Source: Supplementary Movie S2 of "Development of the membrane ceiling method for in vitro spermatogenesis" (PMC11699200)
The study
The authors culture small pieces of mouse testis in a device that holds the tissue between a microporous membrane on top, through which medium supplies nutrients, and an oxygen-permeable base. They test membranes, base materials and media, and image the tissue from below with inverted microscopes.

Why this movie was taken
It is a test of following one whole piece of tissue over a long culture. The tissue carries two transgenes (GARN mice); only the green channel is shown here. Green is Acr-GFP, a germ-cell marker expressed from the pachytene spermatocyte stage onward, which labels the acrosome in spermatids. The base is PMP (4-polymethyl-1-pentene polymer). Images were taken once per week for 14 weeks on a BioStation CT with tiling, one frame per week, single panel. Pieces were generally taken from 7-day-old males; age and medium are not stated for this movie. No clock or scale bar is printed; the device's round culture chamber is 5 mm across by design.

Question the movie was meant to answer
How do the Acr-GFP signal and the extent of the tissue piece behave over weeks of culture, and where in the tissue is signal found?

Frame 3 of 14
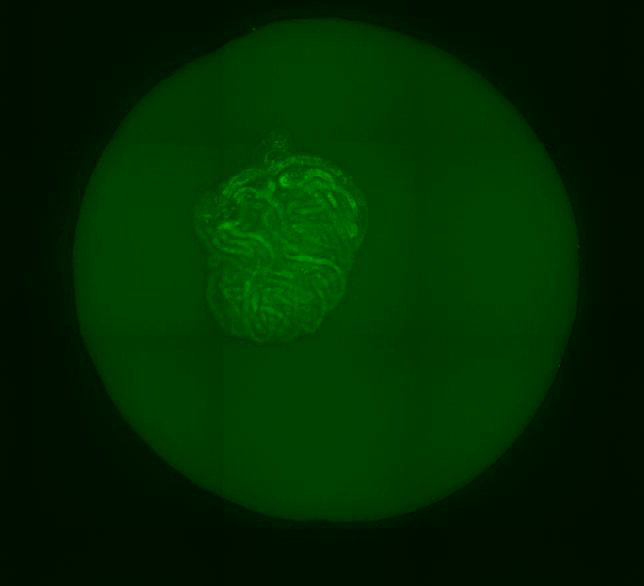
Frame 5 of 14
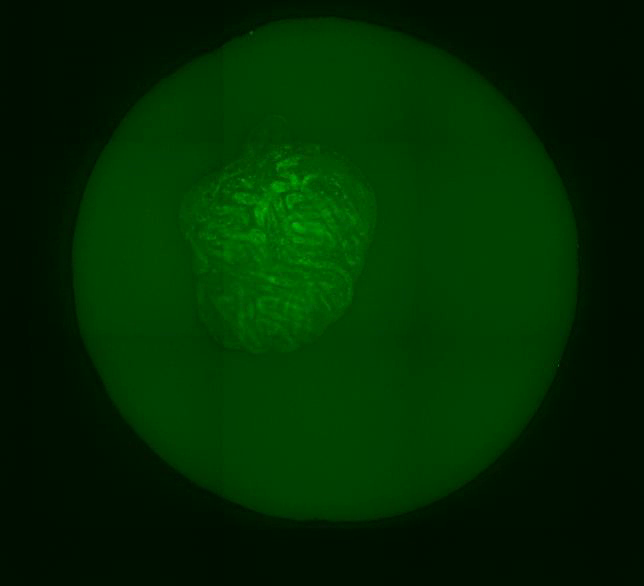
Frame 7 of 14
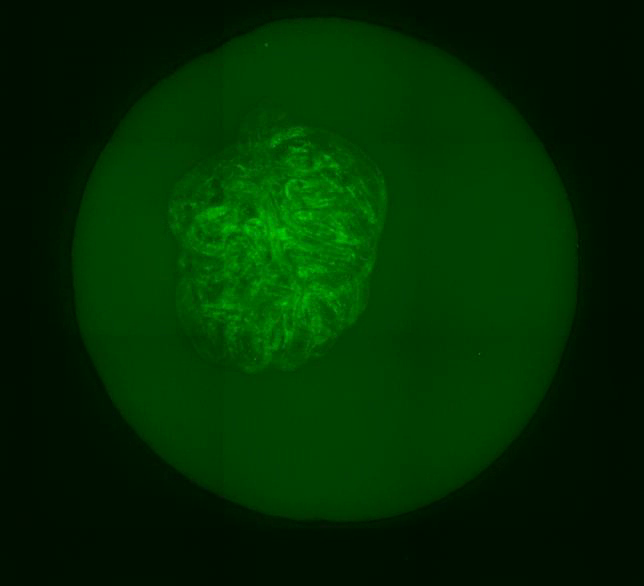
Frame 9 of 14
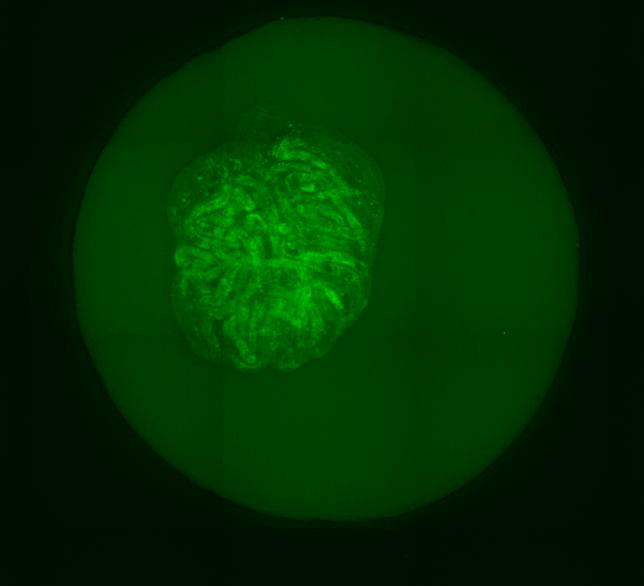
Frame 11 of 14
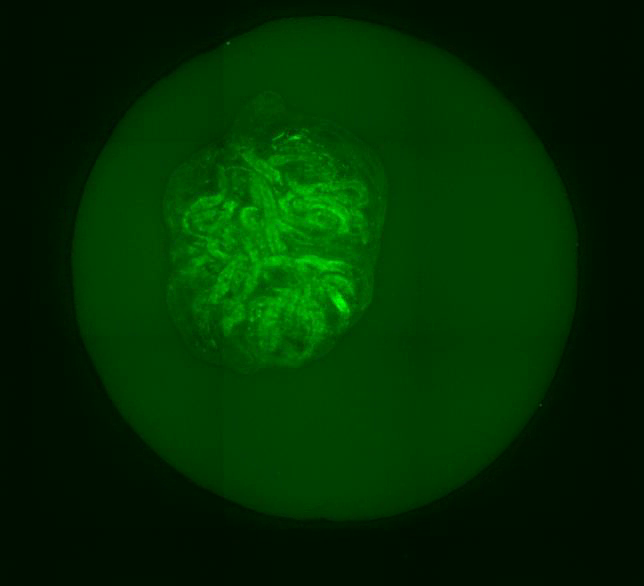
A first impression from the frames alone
The rim beside the lobe produced a first germ-cell wave but did not sustain later ones. Seen: at frames 2-3 the rim beside the lobe is among the brightest Acr-GFP regions and the middle is weaker. By frame 5 the pattern has inverted. The rim recovers only partly at frames 6-7, then stays dim or speckled while the interior cycles on. Rim germ cells therefore could reach pachytene, so these tubules were not incapable from the start. Known: in mice much of the first wave arises directly from early postnatal precursors, while later waves need self-renewing stem cells. Inference: the edge may selectively lose stem cells or their niche (GDNF, retinoic acid, or oxygen/medium gradients, or handling damage) while still completing an already-started cohort. The opposite margin is positive at frames 9 and 14, so being at an edge is not enough to explain the loss.

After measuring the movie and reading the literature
One edge of cultured testis falls behind
In one piece of mouse testis grown for 14 weeks, the edge beside a small lobe lit up early with maturing germ cells, dimmed in weeks 4-5, and then fell behind as the middle kept brightening, with a lasting loss of signal on only one of its two sides.

What would decide the cause is missing: stem-cell and Sertoli staining, optical sections, an oxygen map and a second piece. Everything below is one piece.

Acr-GFP marks germ cells from pachytene onward. The claim was that the rim beside the lobe made a first wave and did not sustain later ones. I outlined the tissue in the bright-field movie of the same piece and measured GFP by rim sector.

The one-sided decline is there in relative terms. Of 18 overlapping windows round the rim, 7, all on the lobe side, fall to 0.32-0.51 of their early rim/core ratio; 9, from right through bottom to left, stay at 0.86-1.03; 2 are intermediate. All 7 lobe-side windows also dim in absolute signal at frames 4-5.

The lasting loss is narrower than claimed. Only 2 of those 7 windows, in the upper right, end below their early signal; the other 5 end above it. The upper-left flank dips from 17.3 to 9.8, then reaches 24.1 at frame 13. In the upper right the 12-20% depth shell returns to 19.8 at frame 6, as high as at frame 3 (19.3), before staying at 10-16; the deeper shell recovers and the outermost shell was never bright. So at least one arc probably made a second cohort before fading, which counts against 'first wave only'. Nor was the rim brighter than the core on average, although its best tubules were. The lower-left rim was weak throughout.

The upper-right outer tubules remain visible in bright field from frame 4 to 14 while GFP is low. Bright-field contrast does not suggest blur, but it is a rough proxy. The core gains signal partly by stacking more tubule layers, and tissue area triples, so the fall in ratio overstates biology by an unknown amount.

A patchy failure to keep making late germ cells at the lobe side is my best reading, at about even odds. Stem-cell loss, an early block, handling injury and exposure are not separated. Fig. S2A is mixed on oxygen by eye: the FEP piece has a bright rim and the PMP piece some dim outer tubules, but the PDMS piece, with most oxygen, has bright spots near its edge.

The source paper plots whole-piece area and GFP fraction only. The general pattern is known: Komeya 2016 found early GFP at the periphery and lasting spermatogenesis in submarginal tubules, not at the edge. What remains is a weekly record of a one-sided example, a new case of a known kind.

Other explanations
Causes 1-3 can overlap with the best reading; percentages are rough judgements.

1. Handling or cutting damage on the lobe side (about 30% as main cause). For: one-sided; pieces are cut after tunica removal; in cut isolated tubules that shrank, 7 of 132 expressed GFP. Against: the rim still reached pachytene; the lower-left edge is also weak without a lobe. The cut side is not known.

2. Block before pachytene with stem cells present (about 25%). For: recovery at frame 6 and upper-left return by frames 12-14 imply surviving precursors in some tubules. Against: nothing direct.

3. Oxygen or medium exposure at the edge (about 25%). For: Komeya 2016; by eye, the FEP piece in Fig. S2A has a bright rim and dark centre, and the PMP piece dim outer tubules. Against: 9 of 18 windows here keep their relative signal; in Fig. S2A the PDMS piece, with the highest oxygen supply, has bright spots close to its edge, and the lower edge of the PMP piece is bright. Exposure was not measured.

4. Thickness or focus (about 20% as the main source of the relative fall). For: the core sums more layers, and in 5 of 7 windows only the ratio falls. Against: the dip at frames 4-5 is absolute and one-sided; bright-field contrast rim/core is 1.21-1.36 on the lobe side, similar to 1.15-1.44 elsewhere. Bright-field focus is only a rough proxy and the file is compressed.

5. Different tubules in the rim later (about 15%). Area grows from 15,728 to 48,337 px. The upper-right arc can be followed in bright field from frame 4, not from frame 3 in GFP; upper-left tubules cannot be followed.

6. Exposure or tiling artefact (under 3%).

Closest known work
PMC4759809 (Komeya 2016; passages opened) is the nearest: in agarose culture of Acr-GFP testis, GFP starts at the periphery, while long-lasting GFP and spermatogenesis are in submarginal tubules, not at the edge; direct exposure to air and medium is blamed. Same: early edge, later interior. Different: agarose culture, no weekly tracking of one rim in the passages read, no one-sidedness mentioned. Its Supplementary Fig. S3 was not seen. Left as new here: only the weekly course and the one-sided pattern in one piece.
PMC10079070 (passages): cut isolated tubules shrink and rarely express GFP; at 10% oxygen GFP is peripheral only; GFRα1-positive cells become sparser by day 10. No late rim loss in the passages read.
PMC10390558 (passages): in agarose culture para-peripheral tubules near the gel contain spermatids, and some thin tubules hold only Sertoli cells.
PMC6780044 (passages): under a PDMS ceiling GFP is fairly uniform, centre slightly weaker; opposite to the late pattern here.
PMC5684205 (passages): uniform GFP at day 66 in a pumpless device; no edge loss.

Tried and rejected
GFP-threshold outlines leaked at the left and missed the dim rim; replaced by bright-field watershed, which partly excludes the lobe in some frames; the lobe is removed by opening anyway. My first draft said both flanks peak at frame 3 and that the loss is absolute throughout: rejected, because the upper left reaches 24.1 at frame 13 and 5 of 7 lobe-side windows end above their early value. Blur as the sole cause: not supported by bright-field contrast, a rough proxy. Tracking single tubules through GFP frames: possible only in part. Glare from the bright core into the late rim was not measured; it would make the late rim look brighter than it is. No separate test of the registration error was made.

